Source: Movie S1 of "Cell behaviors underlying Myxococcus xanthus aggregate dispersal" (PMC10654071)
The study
The authors film starving M. xanthus, a soil bacterium whose cells glide on surfaces and gather into mounds called aggregates. They track individual cells and run agent-based simulations to ask how cell movement relates to what aggregates do over time.

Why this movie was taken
It is the whole-population view of one replicate (data set 1) whose cell tracks fed the simulations. The population is wild-type strain DK10547 (DK1622 background, GFP-expressing); in the tracking experiments, tdTomato-labelled LS3908 cells were diluted into it 1:800. Cells were spotted on 1% agarose with TPM starvation buffer. Single greyscale panel, apparently phase contrast (the caption does not name the channel), with no fluorescence colours visible. The caption gives 10 to 24 h, presumably after plating. Phase-contrast images were taken every 60 s; the movie's distinct frames appear to be about 2 min apart (estimated). No clock or scale bar is visible.

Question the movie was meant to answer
How do the number, size, shape and position of aggregates behave over this period, and do individual aggregates differ from one another?

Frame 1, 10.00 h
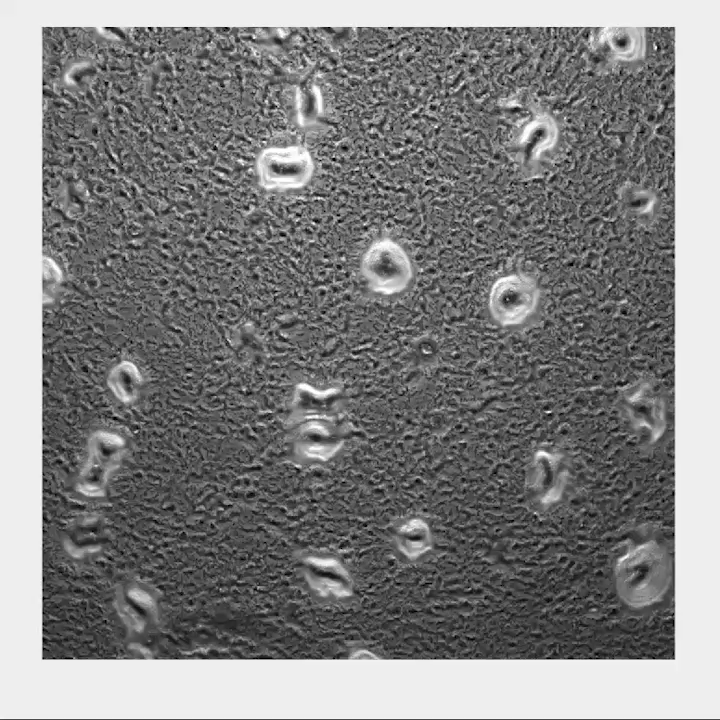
Starving *M. xanthus* cells have already gathered into roughly twenty mounds by 10 h, with a thin, textured mat of cells still covering the agar between them. From other work, these rods glide along their long axes using type IV pili and focal-adhesion motors, and periodically reverse by switching polarity. Starvation triggers the stringent response, and short-range C-signaling coordinates mound building with sporulation [PMC11559036], though how cells are drawn together is unsettled and streams are not essential for a mound to start [PMC12368150]. Tracked cells lengthen runs toward an aggregate and move less inside it [PMC7363006], so each mound is a balance between arrivals and departures rather than a fixed object. The experiment asks how that exchange plays out mound by mound.

The population is well past initiation but not uniform. A few mounds are compact and nearly round, with a dark core and a bright phase halo that suggests a thick, steep-sided pile. Others are elongated, bent or paired closely enough that they may be fusing or dividing, which one frame cannot tell. Several faint patches barely rise above the mat and could be nascent or dispersing. The fine texture between mounds suggests many cells remain outside, probably a reservoir linking neighbours, though single cells are not resolved here.

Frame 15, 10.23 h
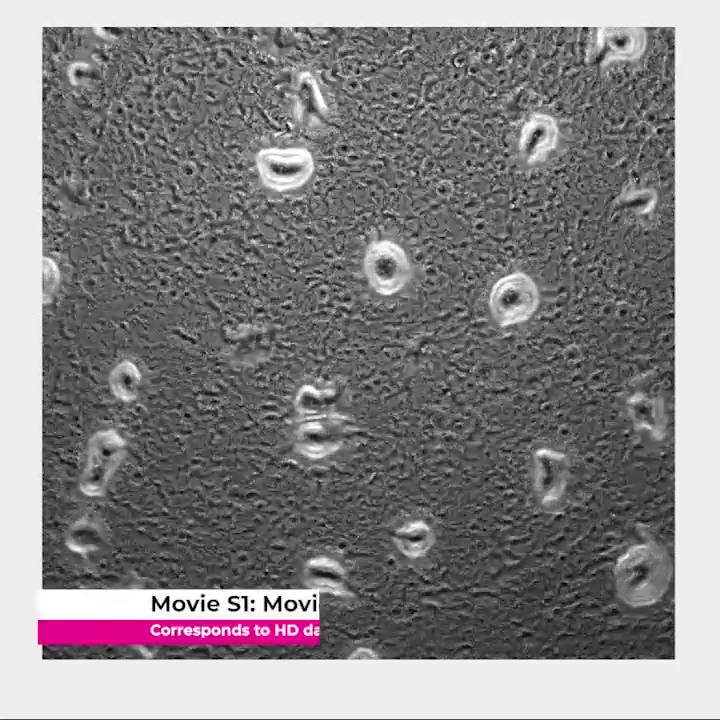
The mounds are already being remodelled unequally: over about 14 minutes the open, irregular ones rearrange their cells while the large round ones hold their place and outline. The ridge-like mound at the top splays open at its lower end, and a faint patch left of centre spreads into flatter bands. No mound disappears. A tiny ring near the field centre dims as the mat shifts over it, but its bright point stays put, so it is not clearly a dispersing aggregate. In other work these cells glide about two micrometres per minute and reverse about every twelve minutes [PMC10803039], so this is time for one or two runs, enough to reshape a thin pile's edge. A larger pile probably holds cells better, since fewer lie near its edge.

Intermediate mounds are reorganizing too. One at upper right loses its side cluster and becomes a cleaner oval, probably by absorbing it, though dispersal is possible. A crescent at lower left closes into a rounder outline. The close central pair remains separate. The caption banner hides one lower-left mound, so its absence is not a loss.

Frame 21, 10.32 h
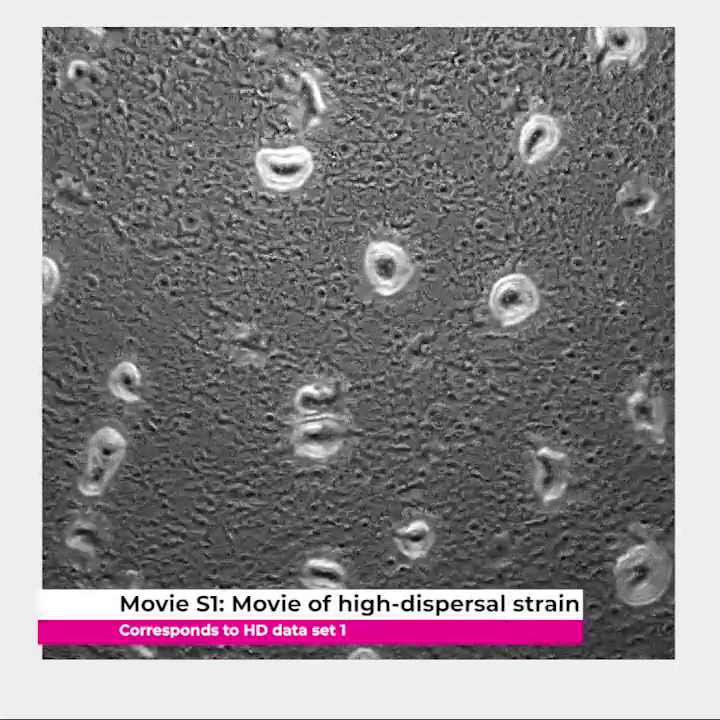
Over these five minutes or so, the weakly built mounds keep loosening while the thick ones barely change, so stability still tracks how compact a mound is. The irregular mound at the top thins along one side to a curved ridge, the low mound at the lower left loses part of its bright rim, and the small mound at left opens along one side into a C. The small wedge near the right edge also grows slightly more diffuse. Their cells are probably gliding out faster than others arrive, though a pile that flattens without losing cells would look similar. The faint patch left of centre neither sharpens nor fades.

The large round mounds keep their positions, with only slight changes in outline, and the upper-right oval stays compact. In the close central pair, the upper partner loses one arm and curls into a hook, yet a gap remains, with no sign of fusion. The caption now calls this a "high-dispersal strain", which fits the loosening, but five minutes cannot show which mounds will finally disperse.

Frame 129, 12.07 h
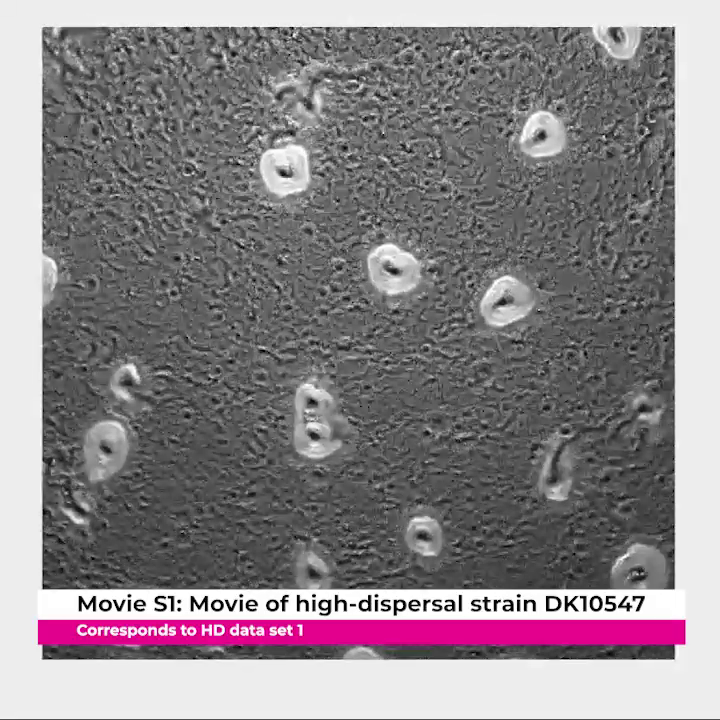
The population is sorting into survivors and losers, by merging as well as by dispersal. The faint patch left of centre sinks into the mat by about 10.9 h, and the upper-left crescent and the small mound near the upper right edge are gone by about 11.5 to 12 h. Loss is not steady. The top mound's ridge closes into a small ring by about 11.2 h, then breaks into dark trails by 12.07 h; the lower-left crescent nearly vanishes by 10.9 h, regathers as a ring closer to its large neighbour, then breaks open again. Loosened cells can evidently be recaptured nearby.

That neighbour, an elongated mound with two cores, draws in its lower half and becomes one pile with a single main core by about 11.7 h. The central pair, separate earlier, now shares one outline around two cores, so its fusion is under way but incomplete. The lower-right mound first tightens into an oval, then opens within the last 20 minutes or so as a dark trail links it to the shrinking right-edge mound. This is probably a stream of aligned cells, though its direction is unresolved.

The large mounds persist, and several become rounder. The small lower-central mound also rounds up and survives, so size alone does not set fate; local cell supply probably matters too.

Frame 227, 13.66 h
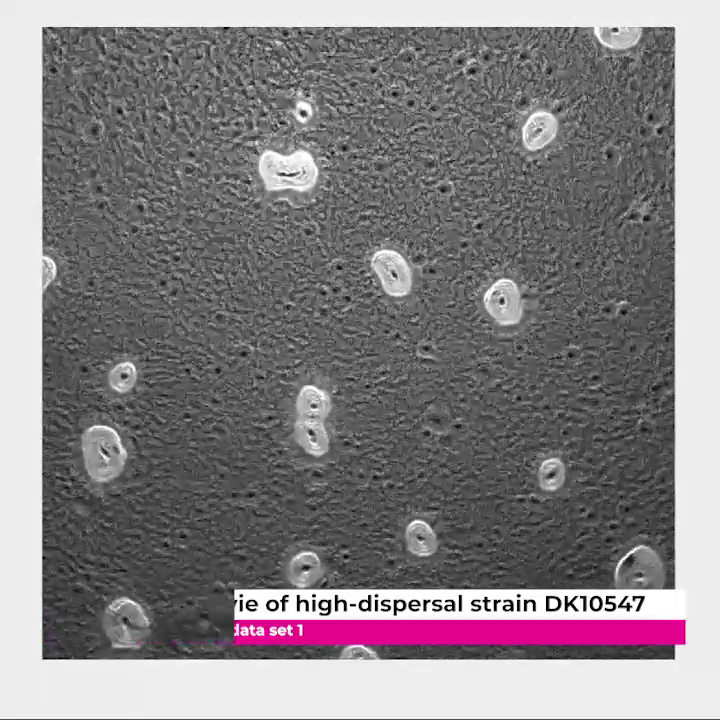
The population is moving from open, streaming mounds to fewer closed and smaller ones. The dark trails retract by about 12.9 h, and the mat's relief stays fine. The lower-right mound loses its link to the right-edge mound and contracts from a streak to a small ring, while the right-edge mound and the lower-left crescent fade into the mat. The small crescent at left instead closes into a ring, and the top mound recondenses from its trails into a tiny, compact mound, so its breakup was not final.

The large survivors contract as well: the central, right-central and upper-right mounds each lose about a quarter to a third of their footprint. Cells are probably packing inward or piling higher, but a net loss to the mat would look the same, because phase contrast does not report cell number. The upper-left mound differs, widening into two lobes while its area falls only about a tenth, so it is reshaping rather than growing. Concentric bands inside several mounds suggest layered tiers, though phase fringes could contribute. The central pair sheds its side flap but keeps two cores and a sharper waist, so my earlier reading of progressing fusion looks premature. The retreating banner uncovers the bottom-left mound, which is not a new aggregate.

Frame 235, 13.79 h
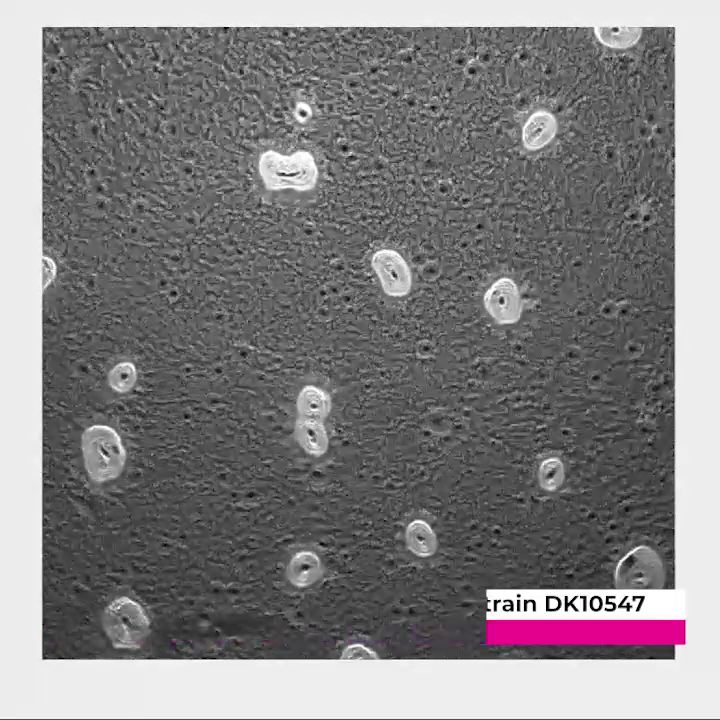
The surviving mounds are in a near-steady state: over about eight minutes none appears, disappears, merges or splits, and their outlines and internal bands barely change. In other work, developing cells keep gliding at micrometres per minute, so this stillness probably reflects arrivals roughly matching departures rather than cells that have stopped. Fewer moving cells would look the same, because individual cells are not resolved here.

The clearest exchange is at a mound's edge. The thin apron below the two-lobed upper-left mound fades, leaving a cleaner lower margin. Its cells were probably drawn into the pile or returned to the mat, and the mound does not grow enough to tell which.

The central pair keeps two cores and its waist, so it is neither fusing nor separating on this timescale. The tiny top mound and the small lower-right ring persist too, but eight minutes is too short to show that closure protects small mounds: both became smaller as they closed.

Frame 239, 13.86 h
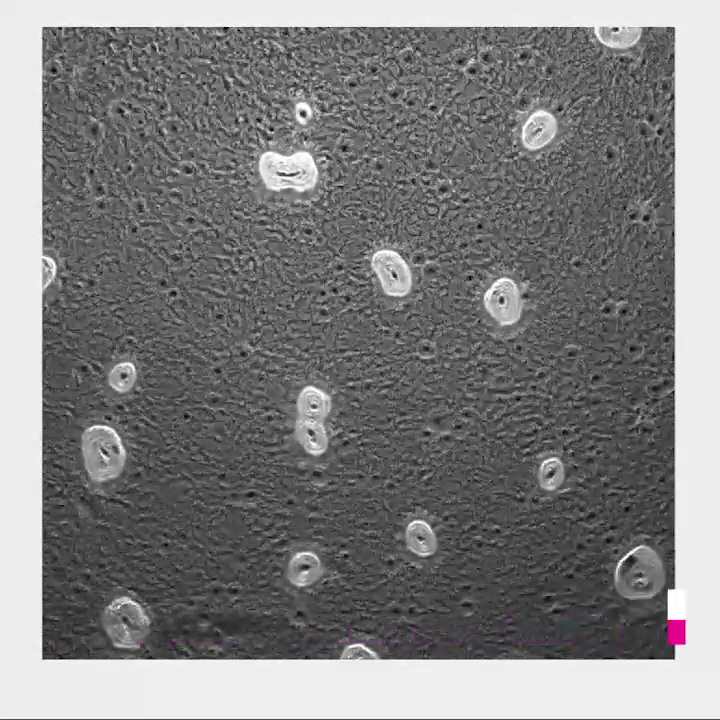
The surviving mounds hold their balance for another four minutes or so. None forms, vanishes, splits or merges, and the central pair keeps its waist and two cores. This extends the quiet phase, but it is too short to show whether these mounds are permanent.

What does shift lies outside them: the fine pattern of the mat rearranges across the field, at the same pace as in the preceding minutes, while the mounds' bands stay put. The mat cells are therefore probably still gliding and could still supply or drain the mounds, though video compression may exaggerate this texture change. The small side flap on the right-central mound softens a little beside spots that do not move, too slight a change to say whether loose cells join the pile or leave it.

The retreating banner uncovers the whole lower-right edge mound, which has a closed, smooth rim and a distinct core, so it belongs with the large, stable survivors.

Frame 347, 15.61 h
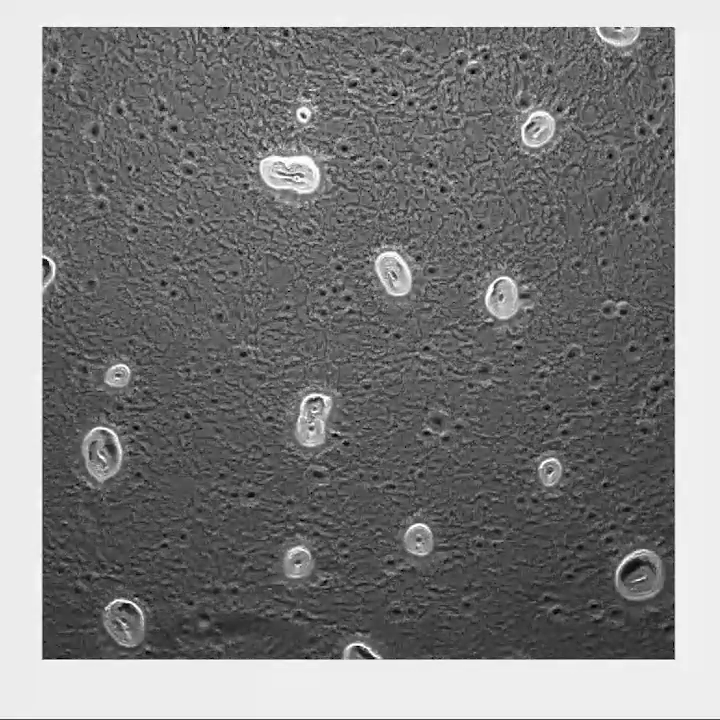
The population keeps every mound it had at 13.86 h, but most are tightening, so the quiet phase is one of consolidation rather than standstill. Several smaller mounds contract into rounder outlines, the left and lower-right ones by about a fifth or less of their area, and the one at left and the lower-central one also shift slightly. Cells are probably packing inward or piling higher, although a modest net loss to the mat would also shrink a footprint.

The central pair shortens, its cores draw closer by about a quarter and its waist becomes shallower, mostly after about 14.4 h. Fusion has therefore resumed, and the stalemate I described earlier was only a pause. The two-lobed upper-left mound still keeps its lobes.

The large mounds hold their area and change inside instead: the lower-right edge mound gradually gains a broad dark interior within a persistent rim, and other large mounds darken too. The dark zone tends to lie on the same side in each, so part of it is probably phase shade-off, a known distortion in such mounds [PMC8468851]; greater thickness or rearranged cell layers could contribute. Sporulation may be beginning by this age in other work, but phase contrast at this scale cannot show it.

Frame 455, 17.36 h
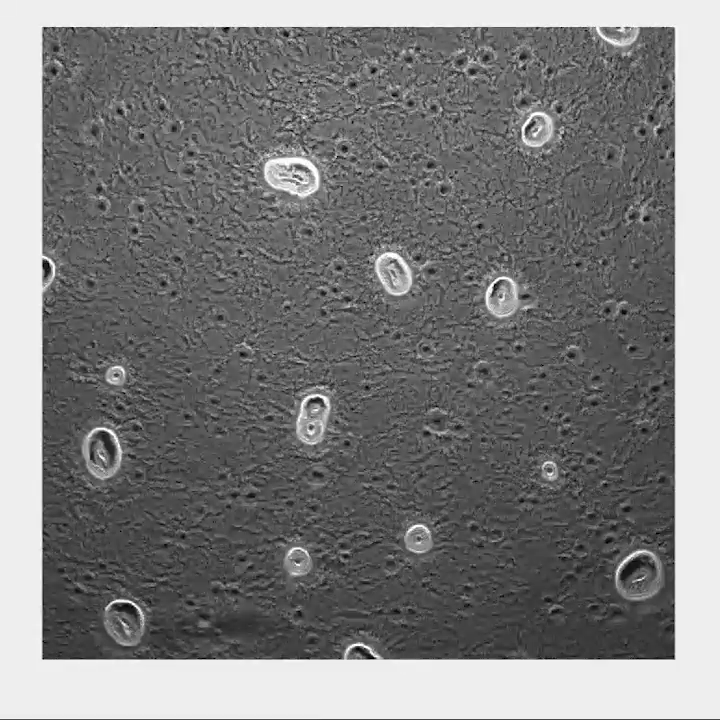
The population loses another mound, and the divide between small and large is widening. The tiny top mound, which had recondensed earlier, breaks its rim at about 15.9 h and is gone by about 16.0 h, leaving a faint granular patch. The small left and lower-right rings shrink steadily, by about a fifth and a third in area, but remain, and the two lower-central mounds lose nearly a fifth each; the central and right-central mounds do not shrink. Once a pile is this small, a modest excess of departures probably empties it, since most of its cells lie near an edge. The top mound was closed and compact for hours before it failed, so closure alone does not prevent loss.

The large mounds stay anchored and resolve their shapes. The two-lobed upper-left mound shortens and its notch fills toward a single oval without losing area, probably as cells rearrange inside one pile. The central pair gains a smoother shared outline but keeps two cores, so its fusion is still incomplete.

The mat shows more smooth patches between its trails. Its cells may be joining mounds, spreading thinly or lysing, which phase contrast cannot separate.

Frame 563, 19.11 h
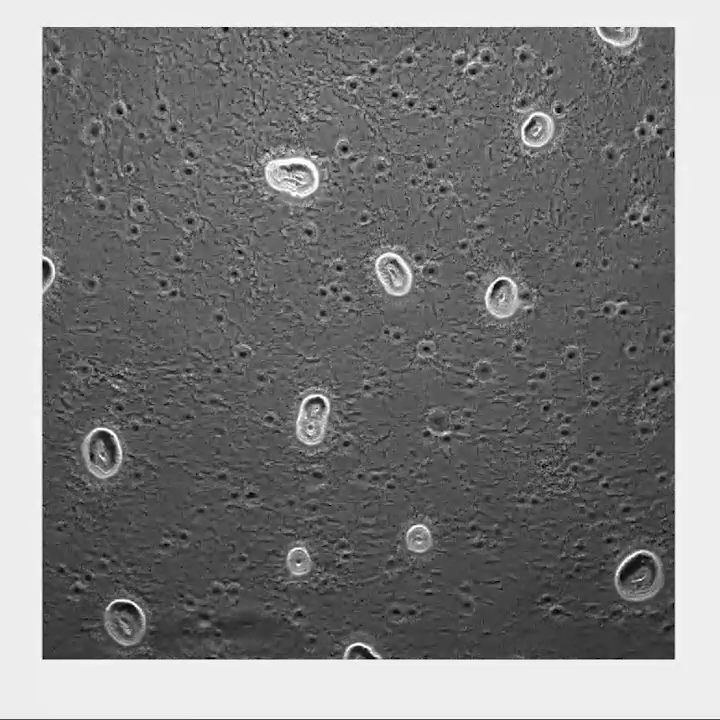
The population loses its two smallest mounds, each by slow shrinkage followed by quick collapse. The lower-right ring breaks its rim by about 17.9 h and is gone by 18.2 h; the small left ring follows, fragmenting by 18.2 h and vanishing by about 18.8 h. The speed of each end suggests that a pile below some critical size can no longer slow or hold its cells. A rough patch remains at each site, so not everything glided away: cells may have spread thinly outward, stopped there or died in place, and texture alone cannot separate these.

The larger mounds stay anchored. The central pair's waist flattens further, but its lower core stays distinct while the upper one blurs, so the outline is fusing ahead of the interior. The two small lower-central mounds persist but lose a further tenth to a quarter of their area, making them the likeliest next losses.

The mat becomes sparser and smoother between persistent dark spots, yet the large mounds do not visibly widen. If departing cells are joining them, the mounds are probably thickening instead; thin spreading or lysis remains possible.

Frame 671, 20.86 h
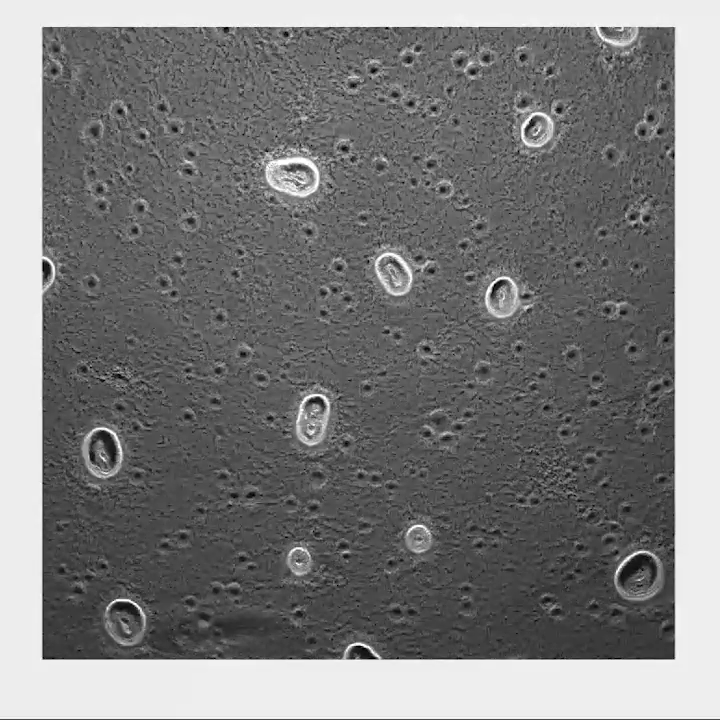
The population settles into a stable set of mounds: all thirteen survive this interval, none forms, and the large ones stay anchored with nearly fixed outlines. Even the two small lower-central mounds hold their footprints, so my expectation that they would be lost next is not supported yet. They may still sit above the size at which departures run away, or the exchange of cells may be slowing across the whole population.

The slow change is within the mounds. The central pair's waist smooths further until the two piles share one oval outline, although both cores remain inside, and the upper-left mound's lower margin rounds off. Cells are probably still rearranging within each pile.

Outside, the mat's longer trails break into short, fine texture that changes more slowly from minute to minute, while its dark spots stay in place. Organized streaming between mounds has probably waned, leaving fewer or more scattered cells to trade. Rough patches still mark the sites of the last two collapses, so at least some of that material has not been cleared into neighbouring mounds.

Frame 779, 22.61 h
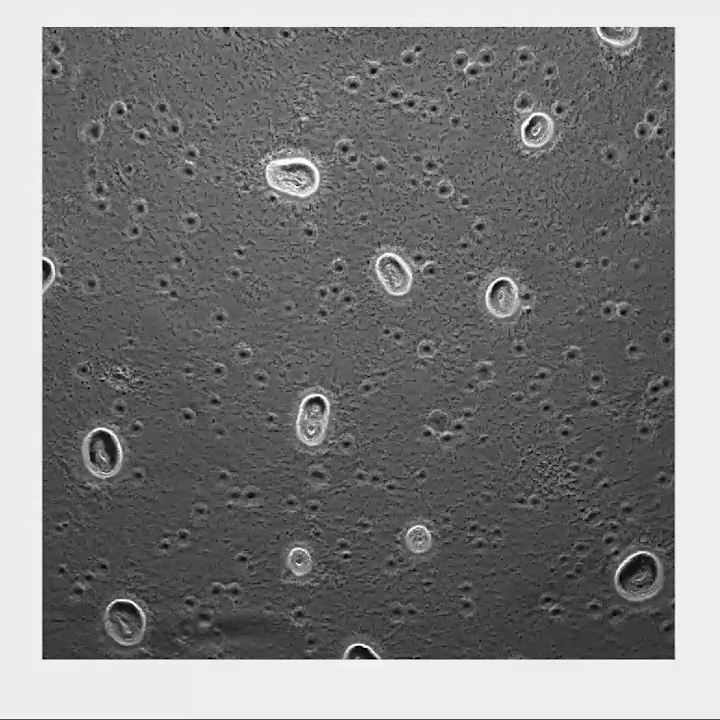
The population stays in its stable state: all thirteen mounds survive another hour and three quarters, none forms, and positions and outlines hardly change. The two small lower-central mounds have now kept nearly the same footprint since about 19.1 h, although rings not much smaller collapsed before that. This favours an exchange of cells that has slowed or come into balance, and makes my prediction that they would be lost next look wrong. Cells maturing toward spores could be less able to leave, but sporulation cannot be seen here.

The central pair keeps two distinct cores inside its shared oval, so its rims have joined without the interiors blending, and fusion has stalled again. Cells there probably rearrange only slowly.

Outside, the mat's fine texture still changes while its dark spots and the rough collapse sites persist, so some cells probably still move. A loose fringe surrounds the upper-left mound, but whether its cells are arriving, leaving or lingering is unresolved.

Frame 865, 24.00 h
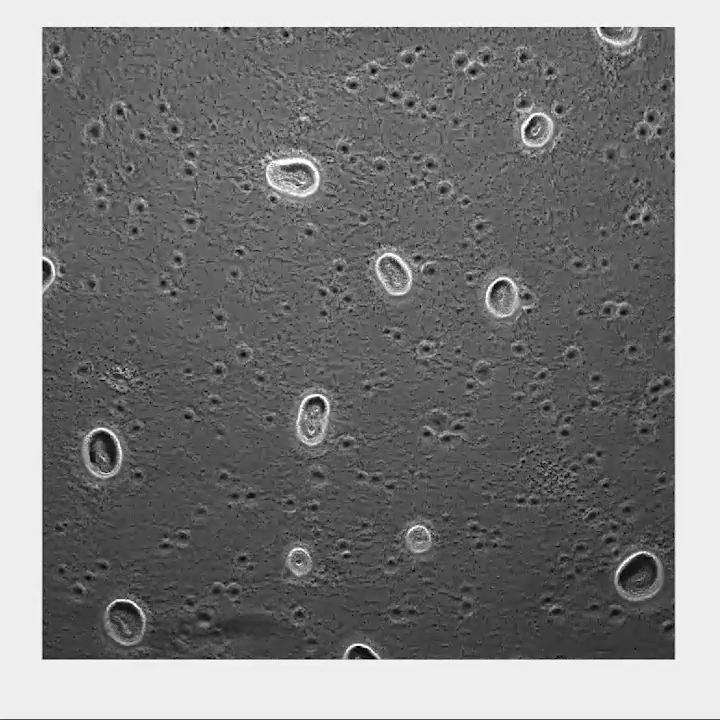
The population ends the movie in its stable state: all thirteen mounds keep their places and nearly the same outlines to 24 h, with no new ones, splits or losses. The two small lower-central mounds persist too, so my forecast that they would disperse fails within this movie. The mat's fine texture keeps rearranging around fixed dark spots, so some cells probably still glide without changing the mounds' net size. Rough patches still mark the last two collapses.

The central pair keeps its shared rim, with traces of both cores still inside, so its fusion never finishes. The right-central mound's inner core becomes less distinct, perhaps as its cell layers even out, though compression could contribute.

Over the whole period, mound number fell from roughly twenty, mainly by early dispersal and later collapse of small mounds, while the large ones stayed anchored and rounded up. Size biased fate without fixing it. Local cell supply and maturation toward spores probably also matter, but neither was measured here.

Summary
Starving *M. xanthus* cells build mounds. From other work, gliding, reversals and longer runs toward aggregates set each mound's balance of arrivals and departures [PMC7363006], though single cells are not resolved here. At 10 h, roughly twenty mounds stand in a thick, textured mat. Until about 12.9 h the population sorts itself: weak mounds sink into the mat, others open into dark trails, then reclose or vanish, and a two-cored lower-left mound becomes one pile. Between about 12 and 13.7 h most survivors close and contract, several large ones by a quarter to a third of their footprint. Slow consolidation follows, with three small mounds shrinking and collapsing at about 16.0, 18.2 and 18.8 h. The mat's relief fades to about half its starting contrast, its trails break up and its pattern changes more slowly, so organised traffic has probably waned. Thirteen mounds persist from about 19 h to 24 h. The central pair comes to share a rim without fully blending. The large survivors smooth their outlines, and several gain darker interiors, which may be partly phase shade-off and partly thicker or rearranged layers.

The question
Mound number falls from roughly twenty to thirteen, and no clearly new, lasting mound appears. Fates differ: some disperse early (10.00 to 13.86 h), some shrink and then collapse (13.86 to 19.11 h), one two-cored mound becomes a single pile, one pair partly fuses, and the large ones persist (19.11 to 24.00 h). Survivors become smoother ovals; most contract before about 15.6 h, and the large ones then hold their area while small ones keep shrinking to about 19 h. The large ones stay nearly in place, while a small lower-central mound shifts by about one final diameter, mostly before 14.7 h. Small size raises the risk of loss, but two small mounds survive. The movie clearly shows that aggregates differ, but answers only partly overall: faint mounds make the starting count uncertain, and neither cell exchange nor height is measured.

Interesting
1. The two latest collapses leave strong granular patches that still mark their sites at 24 h. The 16 h collapse leaves a fainter one, one early loss near the upper right edge leaves flecks around two dark spots, and the two early crescents leave almost nothing. Residue may therefore grow with developmental age, as if more cells had become immotile, lysed or begun sporulating before a later mound failed. The patches are clear, but their contents are a guess and the losses are few. High-magnification imaging, a spore-gene reporter and sonication-resistance counts could test this.

2. Dark, often haloed spots stay fixed as the mat thins. One sits where a tiny ring lay near the field centre at 10 h, so that ring was probably such a spot, intermittently hidden by the mat, rather than an aggregate. Spots could be agar pits or small stationary cell clusters. Their persistence is fairly certain, their identity unknown. Imaging cell-free agar and using GFP and surface profiling would separate these.

3. The central pair shares a rim for hours while traces of both cores remain, whereas the two-cored lower-left mound became one pile within about two hours before 12 h. Interior cells may mix more slowly once mounds have compacted. I am moderately confident about the cores, less about mixing. Photoconverting one core and following its cells would test it.

